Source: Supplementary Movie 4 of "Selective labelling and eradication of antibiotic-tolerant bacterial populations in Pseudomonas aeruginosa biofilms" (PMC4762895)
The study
The authors grow P. aeruginosa PAO1 biofilms in flow chambers, treat them with the antibiotic colistin, and study how the biofilm cells respond, using live confocal imaging, proteomics and mutants.

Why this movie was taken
It is part of the basic description of a wild-type biofilm during long colistin exposure. The biofilm was 72 h old when treatment began, with 10 µg/ml colistin and 4 µg/ml propidium iodide (PI). Cells carry GFP (green); PI (red) stains dead cells. Live cells appear green, dead cells red or yellow (red and green overlapping). Single panel: a confocal stack (40x objective) shown as a 3D rendering in a wire-frame box, seen obliquely from the side. Medium flows over the biofilm; its direction in this view is not stated. Nine frames, no printed clock; the caption gives 24 to 34 h of treatment, the methods 24 to 32 h, so the frame interval is unsure. Scale bar 10 µm.

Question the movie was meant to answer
During this period of colistin treatment, do the amount and position of green and red/yellow cells change, and if so where and how?

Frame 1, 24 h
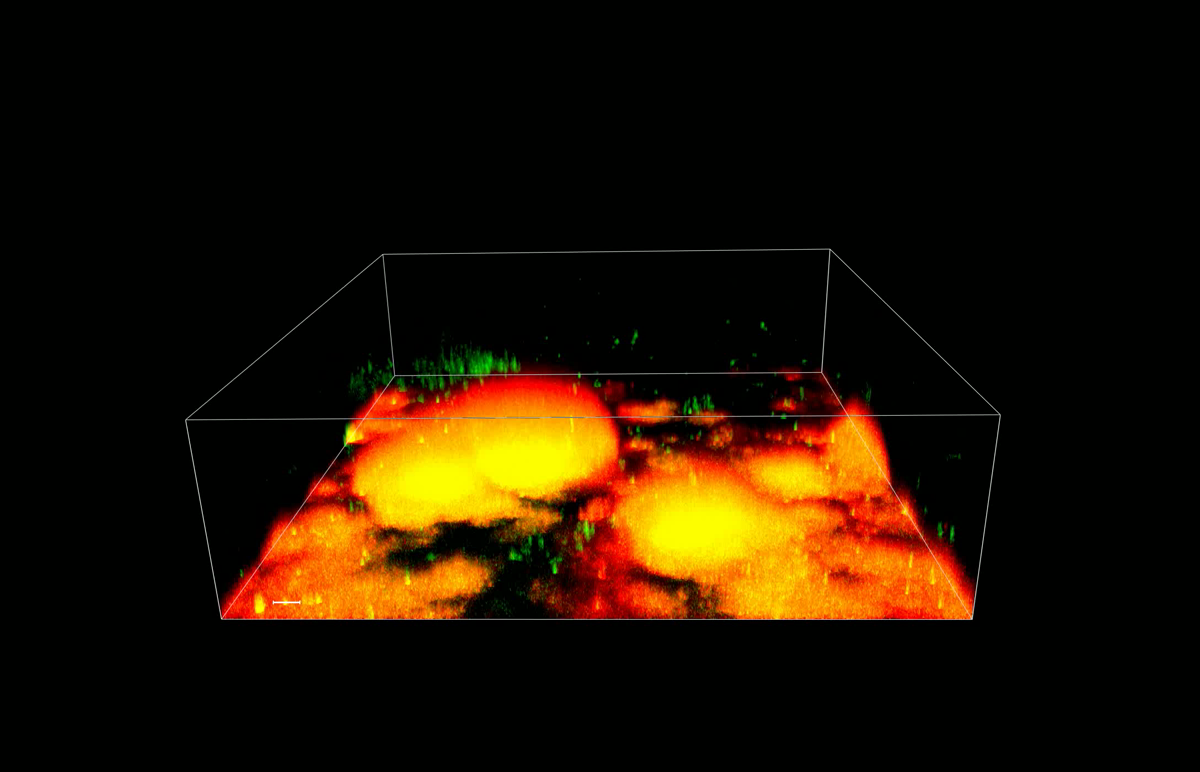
A *P. aeruginosa* biofilm is a community of cells held on the glass by a matrix of polysaccharide, protein and extracellular DNA, built into rounded microcolonies with channels between them and fed by flowing medium. Colistin, a cationic lipopeptide, binds lipid A in the outer membrane, displaces its stabilising divalent cations and then disrupts the inner membrane. PI can then reach the DNA, so killed cells that retain GFP show both signals. The movie asks whether any cells withstand this and what they do next.

After 24 h, colistin has already permeabilised most of the biomass: the large microcolonies and much of the flat layer around them are PI-positive. Their dead cells still hold the architecture together, probably through the matrix. The microcolony interiors retain strong GFP alongside PI, whereas the rims are mostly PI, perhaps because outer cells have leaked more GFP, though saturated signal hides detail inside.

A minority of cells is GFP-positive without PI, so their membranes are presumably intact. They form a loose patch behind the largest microcolony, small groups between colonies and scattered cells elsewhere; their upright streaks probably reflect axial blur, not cell orientation. Matched with the paper's top view of this field, the rear patch lies nearly 30 µm above the base of the dead layer, so survivors that seem to touch dead material may only lie in front of it. In earlier work, colistin-tolerant *P. aeruginosa* sat on the biofilm surface, belonged to a migrating population and induced the *pmr* system, which modifies lipid A (PMC2270907). One frame cannot distinguish survivors that stayed put from migrants, regrowth or new arrivals.

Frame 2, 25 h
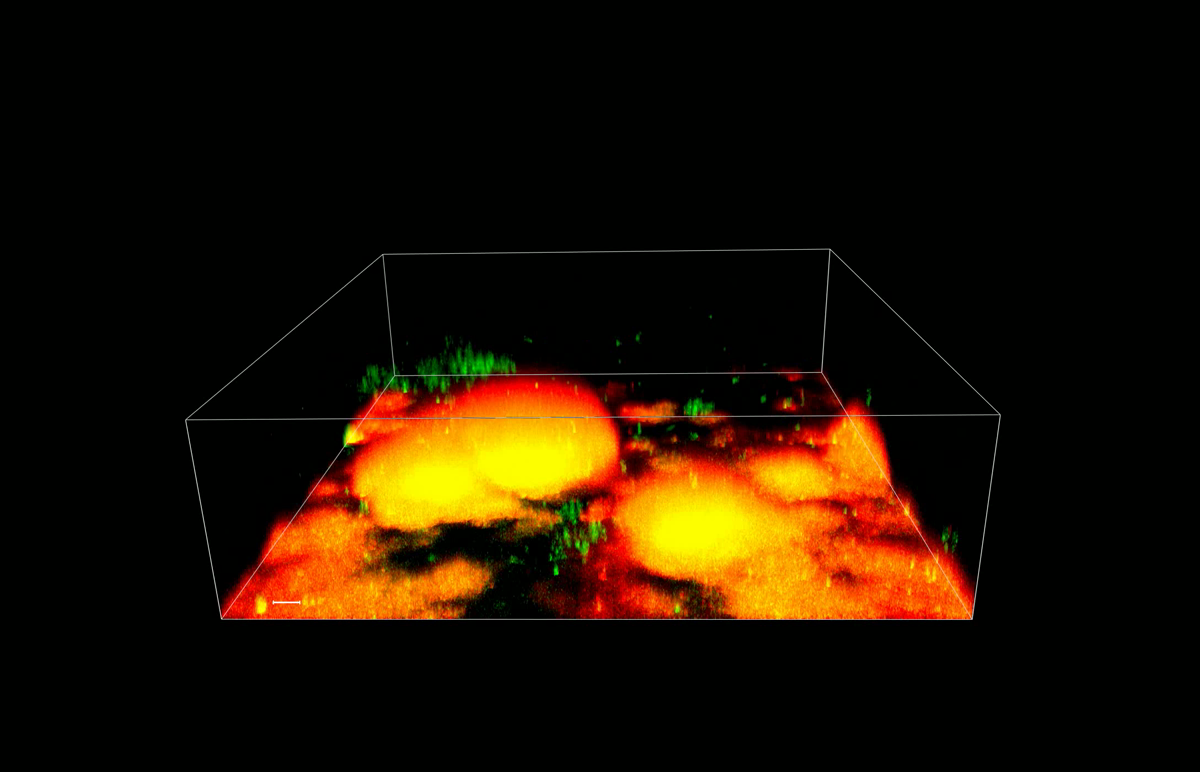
The surviving cells are becoming more clustered while the dead microcolonies stay in place and the thin dead layer starts to go. In the channel between the two largest microcolonies, GFP-positive, PI-negative cells were loosely scattered. They now form a denser group, and the live area there has at least doubled in about an hour, too fast for division alone. The group in the gap behind the channel has also filled in, while fewer isolated live cells remain toward the back. In this view the channel group seems to surround a small dead aggregate, but in the paper's top view it lies about 40 µm from it and higher, beside the second microcolony, so the contact is only along the line of sight.

Gathering of motile survivors probably contributes: *P. aeruginosa* can pull itself over surfaces with type IV pili, and in earlier work colistin-tolerant cells belonged to a migrating population that colonised microcolony tops (PMC2270907). Division, capture of drifting cells and loss of loosely attached ones could also contribute, and hourly frames do not let individual cells be tracked. The new groups lack PI, so their membranes probably remain intact despite continued colistin.

The microcolonies keep their outlines, so sample drift does not explain the clustering. Thin dead patches on the channel floor and toward the back have lost PI signal, probably through lysis or detachment of dead cells.

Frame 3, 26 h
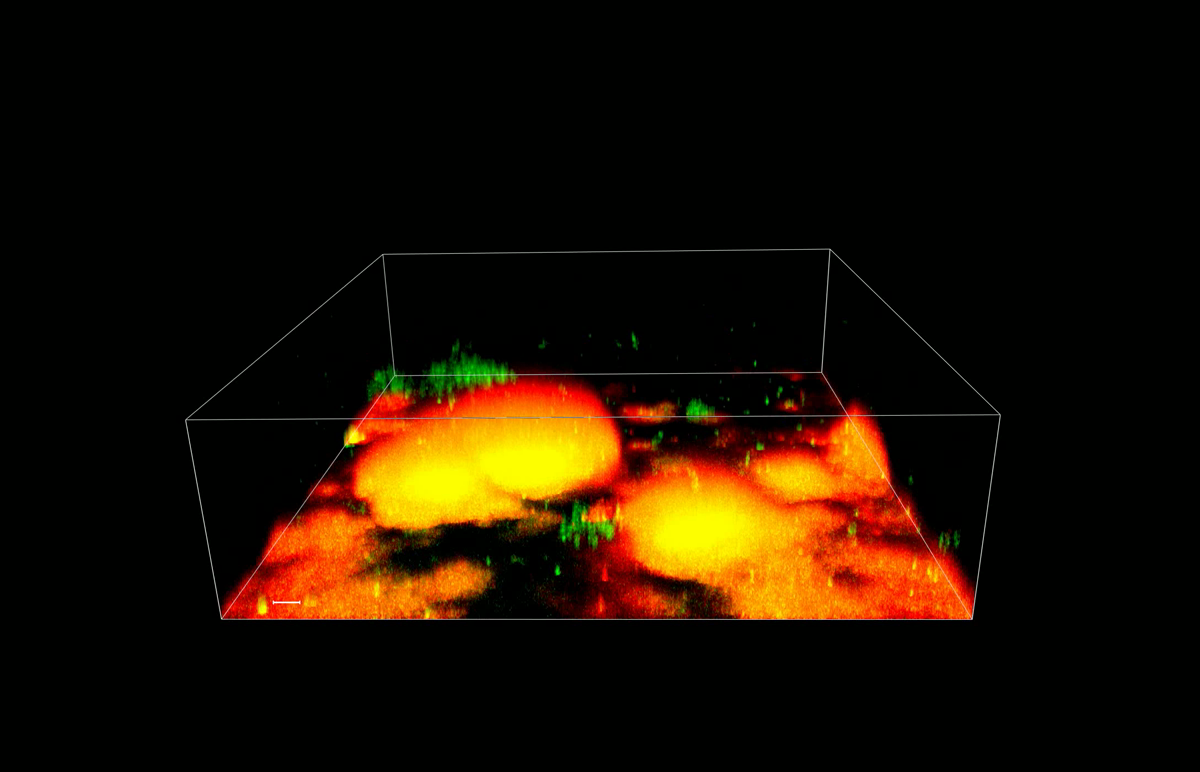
The survivors continue to gather, drawing into tighter clusters as the thin dead layer shrinks beneath them. In the channel, GFP-positive, PI-negative cells that straggled across the gap now form a compact, nearly continuous band, and its outskirts are emptier. The band lies roughly 20 µm above the base and, in the top view of this field, reaches toward the edge of the second microcolony; the small dead aggregate that it seems to hug lies well behind and below it. One isolated live cell farther out stayed where it was, as did the dead microcolonies, so the sample did not shift and not every survivor moves. The far group and the patch behind the largest microcolony have also become denser.

Because the channel group fills in while its outskirts empty, rearrangement fits better than division alone, though detachment of outlying cells could contribute. Type IV pili probably pull cells together, and matrix left from the thicker biofilm, unlabelled here, could hold them above the floor. GFP–PI overlap where the band crosses the aggregate is live cells seen in front of dead ones: from above, the aggregate gains no GFP. The large microcolonies show no clear recolonisation yet.

The dead patches on the channel floor and toward the back lose PI quickly in this interval, so weakly held dead cells are being lysed or washed off while the microcolonies persist.

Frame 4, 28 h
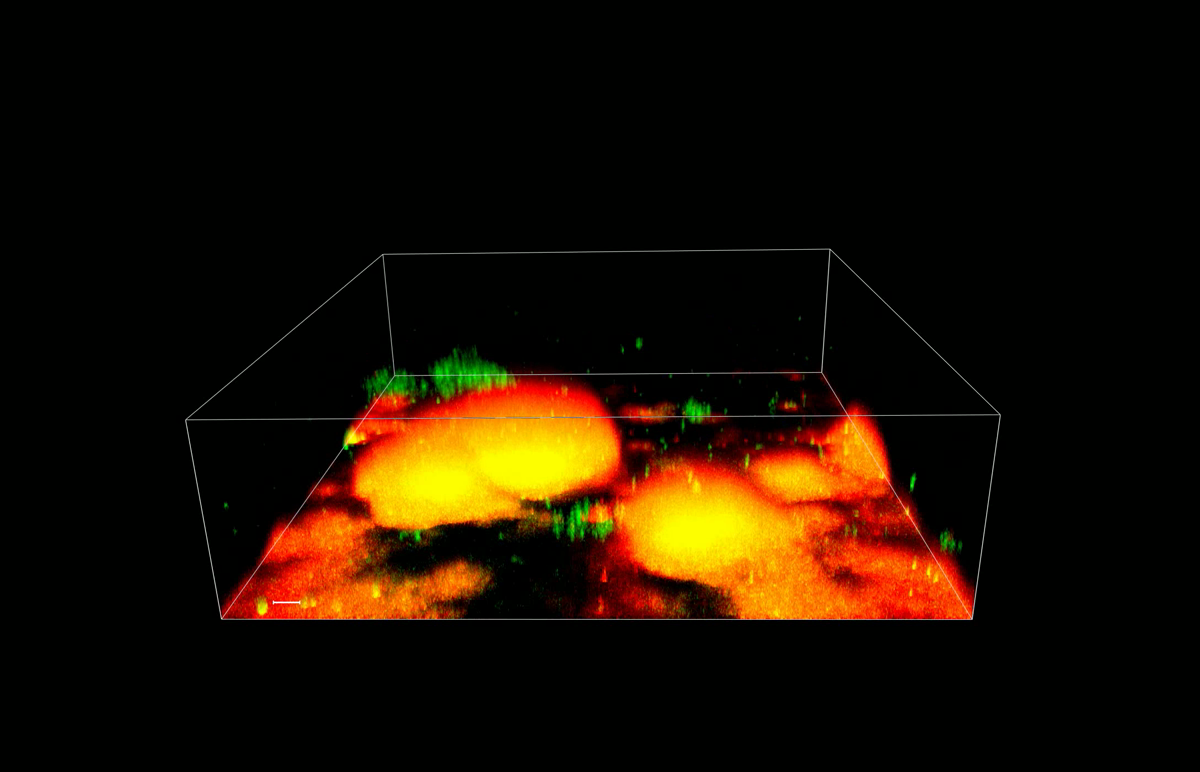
The surviving population is now building denser aggregates, and the gain looks like more than regrouping. Behind the largest microcolony, GFP-positive, PI-negative cells have thickened into two compact masses with a narrower gap between them; their live area is up by about a sixth, with no obvious matching loss of cells nearby. Division probably adds to migration here, since an hour or more could allow tolerant cells to divide, but arrivals from outside the view could do the same.

In the channel, the survivors' band has spread slightly without gaining much, and the isolated cell that had stayed put on the floor is gone, having moved or detached. A live group has become visible at the foot of the largest microcolony. The top view of this field shows a loose string of survivors already there, now roughly doubled, so a further aggregate is forming beside dead biomass. A small group at the field's edge, beyond the flat layer, has also enlarged.

The dead microcolonies keep their shape and staining, but the thin dead patches continue to fade and shrink. The new groups remain PI-negative, consistent with tolerance that persists under colistin. Survivors border the dead colonies, but do not clearly cover or enter them.

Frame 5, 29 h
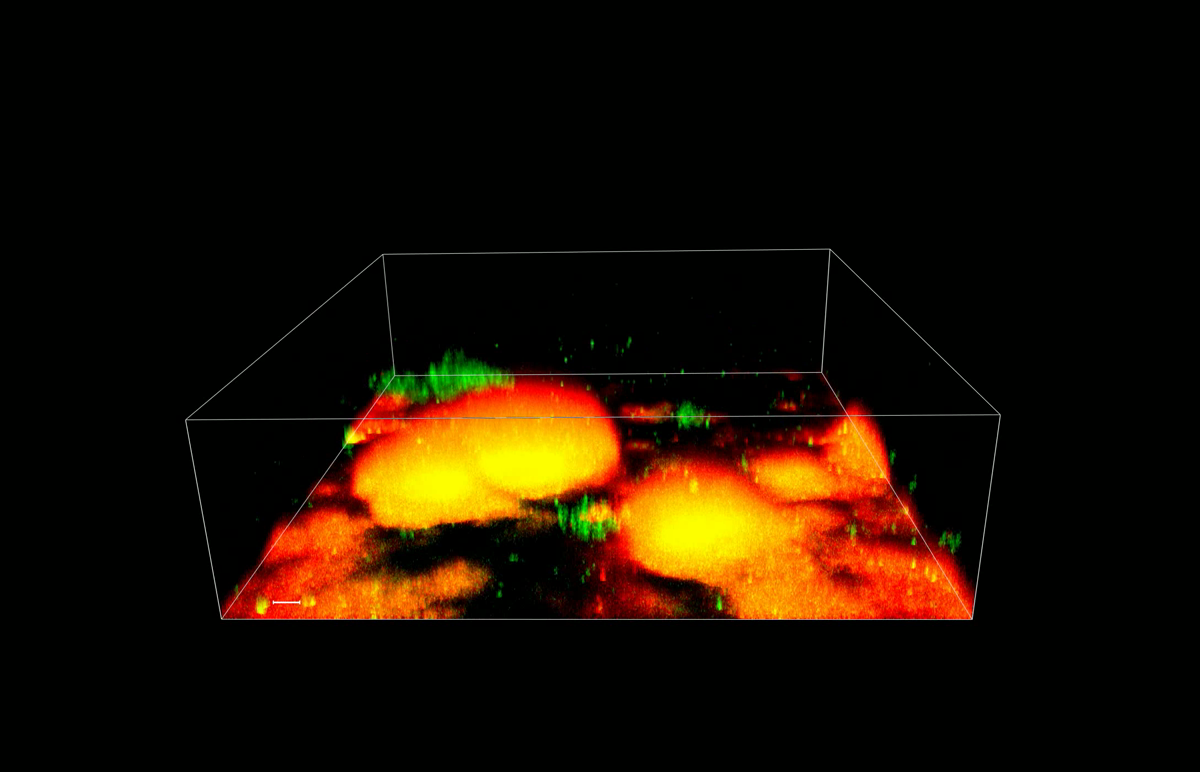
The survivors are consolidating their existing aggregates rather than founding new ones. Behind the largest microcolony, the two GFP-positive, PI-negative masses have largely closed the gap between them, as expected if cells spread, divide or migrate into it. In the channel, the band has drawn closer together, and its outlying cells are sparser. The far group is little changed in size but has shifted a few micrometres toward the channel.

The small dead aggregate now appears to carry more GFP over its PI. This is neither climbing nor new killing: in the top view it remains PI-positive without gaining GFP, so the denser live group is simply seen in front of it.

The small group at the foot of the largest microcolony looks thinner in this oblique view, but from above it is at least as large and more compact. Its cells have probably pulled together close to the dead microcolony, whose bright signal hides many of them here. A few isolated live cells remain on the channel floor, so recruitment is incomplete.

The dead microcolonies keep their form and staining, and the thin dead layer also changes little this time. With no clear recolonisation inside, the live population is still reorganising mainly around their margins and above the thin layer.

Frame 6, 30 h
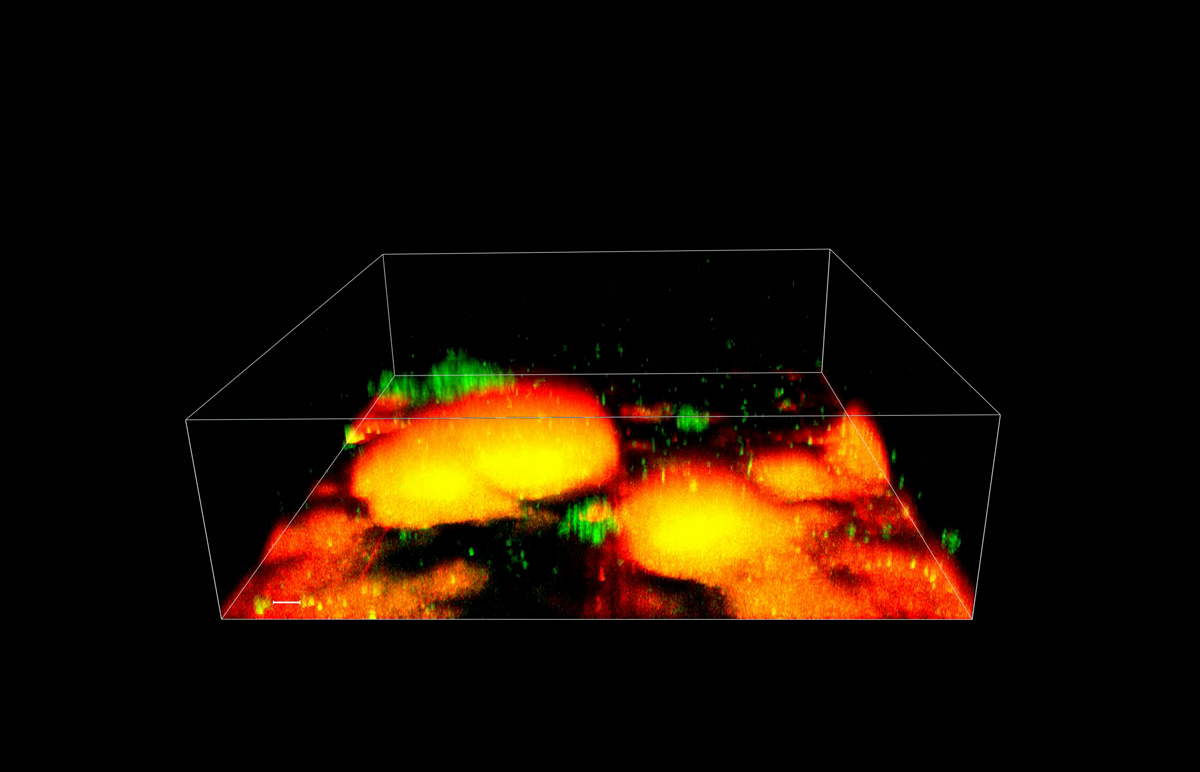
The survivors are still pulling together, while more single live cells appear across the open surface behind. In the channel, the GFP-positive, PI-negative band has drawn in its trailing cells on the side away from the neighbouring microcolony, making one compact group. The small dead aggregate still shows behind it, as expected for a structure farther back and lower down. The far group has gained about a quarter in area and moved further toward the channel, whereas the masses behind the largest microcolony are little changed. From above, the group at that microcolony's foot has about doubled, although most of it is hidden against the bright colony in this view. The group at the edge of the flat layer is also larger and denser.

The remaining cells on the channel floor occupy different positions, consistent with moving survivors, though detachment and replacement would look the same. Behind the channel, single live cells are more numerous, yet no cluster has visibly shrunk. They may be newly attached cells carried in by the flow, or offspring leaving the aggregates; both would require cells that tolerate colistin. The dead microcolonies remain intact and PI-positive.

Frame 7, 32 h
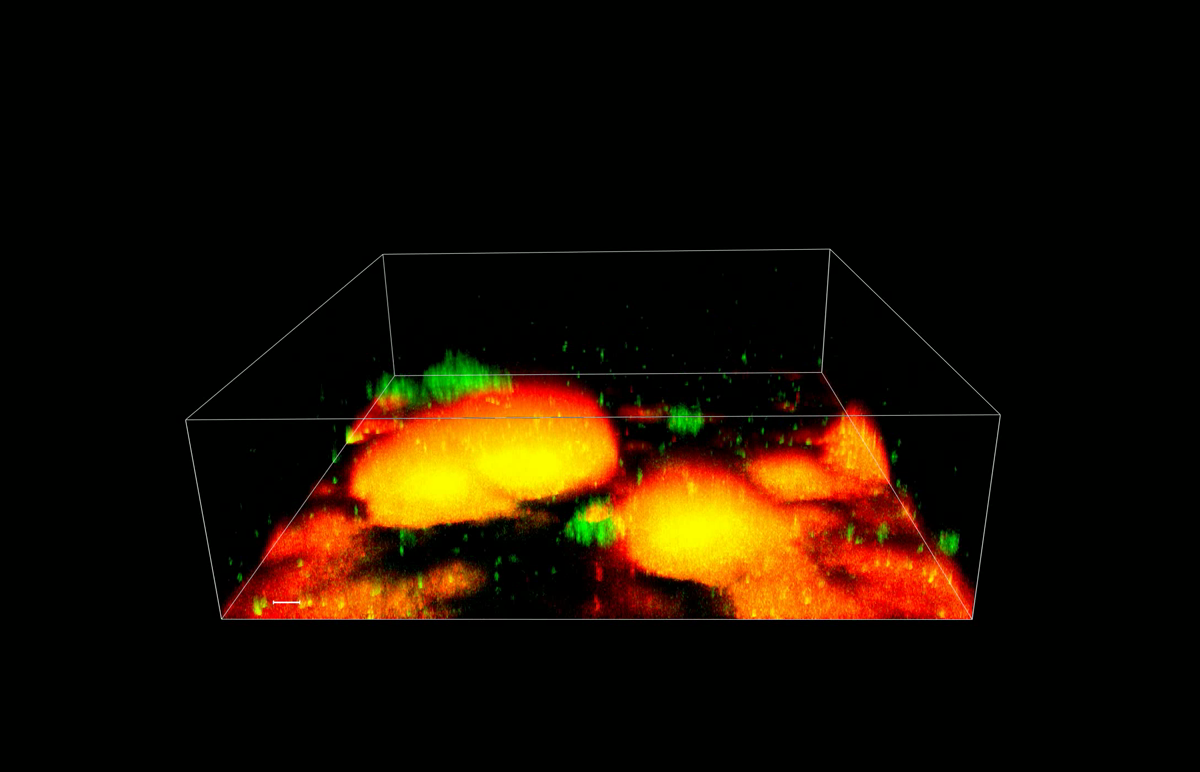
The survivors are tightening within the aggregates they already hold, with modest net growth, while another stretch of the thin dead layer is lost. Behind the largest microcolony, the main GFP-positive, PI-negative mass has become a denser, smoother dome, and a notch separates it from its smaller neighbour, so the merger I described at 29 h looks incomplete or reversible. The channel group has rounded up with little gain, whereas the far group has grown by about a quarter while moving toward the channel. Cell–cell adhesion and pili-driven pulling would probably produce the rounding. The group at the foot of the largest microcolony has also gained cells when seen from above.

Single live cells remain changeable: several now sit along the outer flank of the largest microcolony and over the flat layer's edge, where almost none were visible at 30 h, and small live groups show in a gap of the right-hand flat layer. Movement, detachment and fresh attachment could each explain this.

The thin dead patches on the channel floor, around the microcolony's foot and toward the back have clearly faded and shrunk, so dead cells there are probably being lysed or detached. The dead microcolonies keep their form and staining, with no clear invasion by live cells.

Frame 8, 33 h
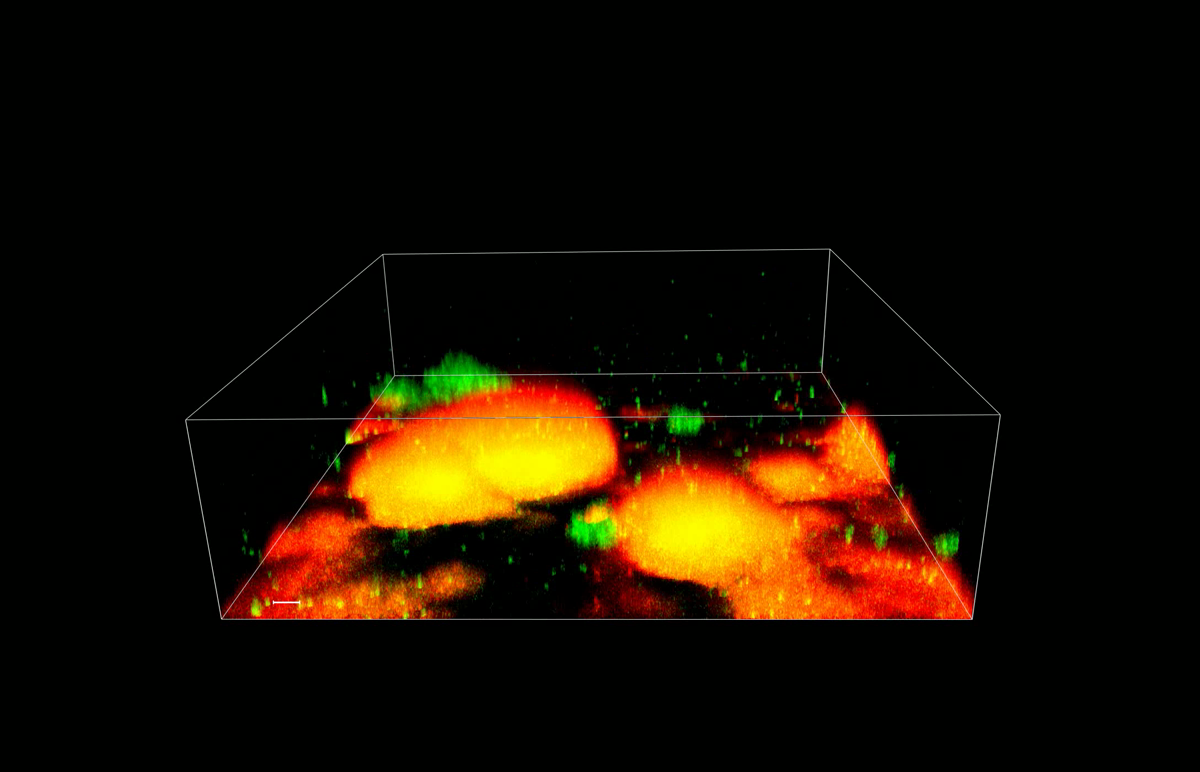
The surviving aggregates are holding and slowly enlarging under colistin, while the single live cells between them keep turning over. Behind the largest microcolony, the smaller GFP-positive, PI-negative mass has broadened toward the main dome and made the notch shallower. Since this gap has narrowed and reopened before, cells shifting within the aggregates explain it as well as division does. The channel group stays compact in front of the small dead aggregate, and the far group is slightly larger.

Live cells on the channel floor again occupy different positions. Many more appear on the open surface behind the right-hand microcolonies, and one now lies along an outer flank there, so dispersal or fresh attachment may be adding to the population as recruitment continues. The groups in and beyond the right-hand flat layer have also enlarged. The group at the largest microcolony's foot shows only its fringe here; from above it has become a compact, elongated aggregate running up to the dead colony, and it is still growing.

The dead microcolonies remain PI-positive, with no clear invasion, while the thin dead layer around them recedes further.

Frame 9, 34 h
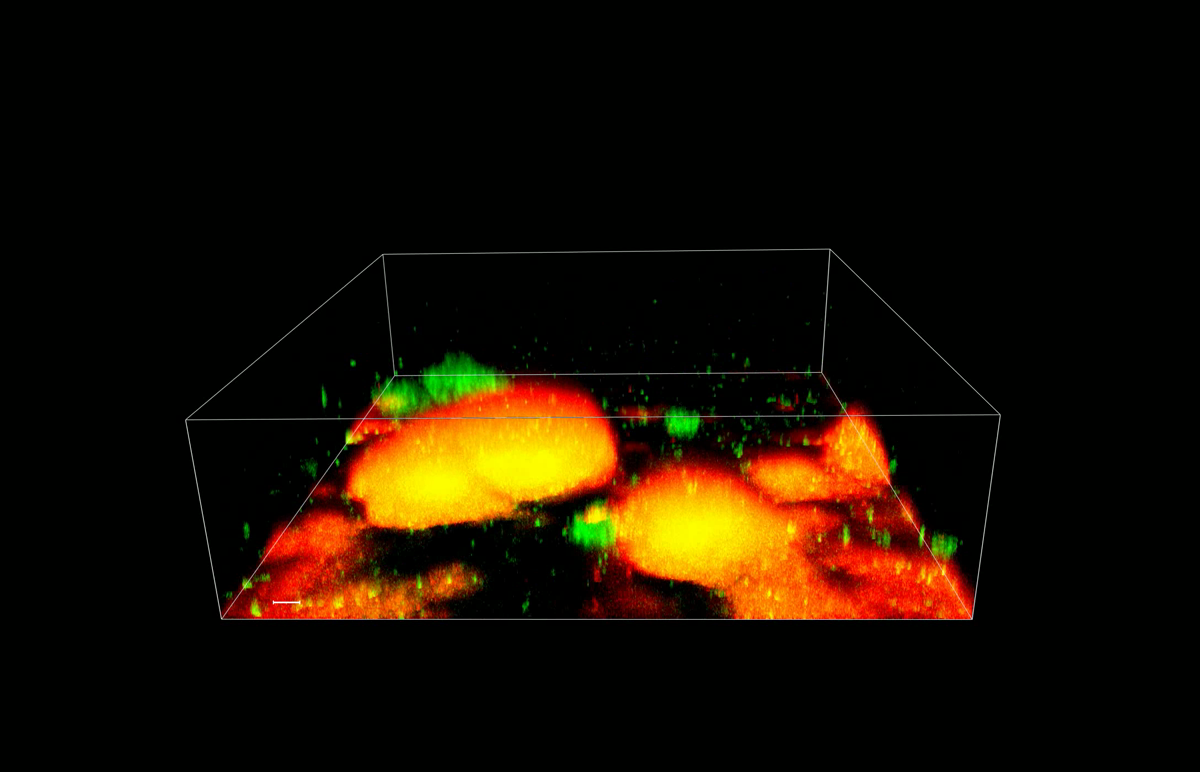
The established survivor aggregates persist to the end of the movie, while loosely attached cells keep changing places. The visible fringe of the GFP-positive, PI-negative group at the largest microcolony's foot has mostly gone, leaving a few cells; since the bulk of that group was hidden against the bright colony, it may have drawn in rather than dispersed. Around that microcolony's outer flank, a faint, loose cluster and several single cells now occupy nearly bare surface. Relocation, detachment with fresh attachment, or both could explain this.

The far group has rounded up slightly, and the channel group, the paired masses behind the largest microcolony and the group at the right-hand edge hold their positions, probably through pili and matrix adhesion. GFP–PI overlap where the channel group crosses the dead aggregate is again probably one seen in front of the other.

Across the movie, the dead microcolonies barely change in outline, the thin dead layer recedes, and PI-negative cells gather into compact aggregates beside and above dead biomass, while the live area grows nearly threefold. That supports colistin tolerance with active reorganisation and a real increase in survivors, from division, arrival or both; it does not show clear recolonisation of the dead interiors.

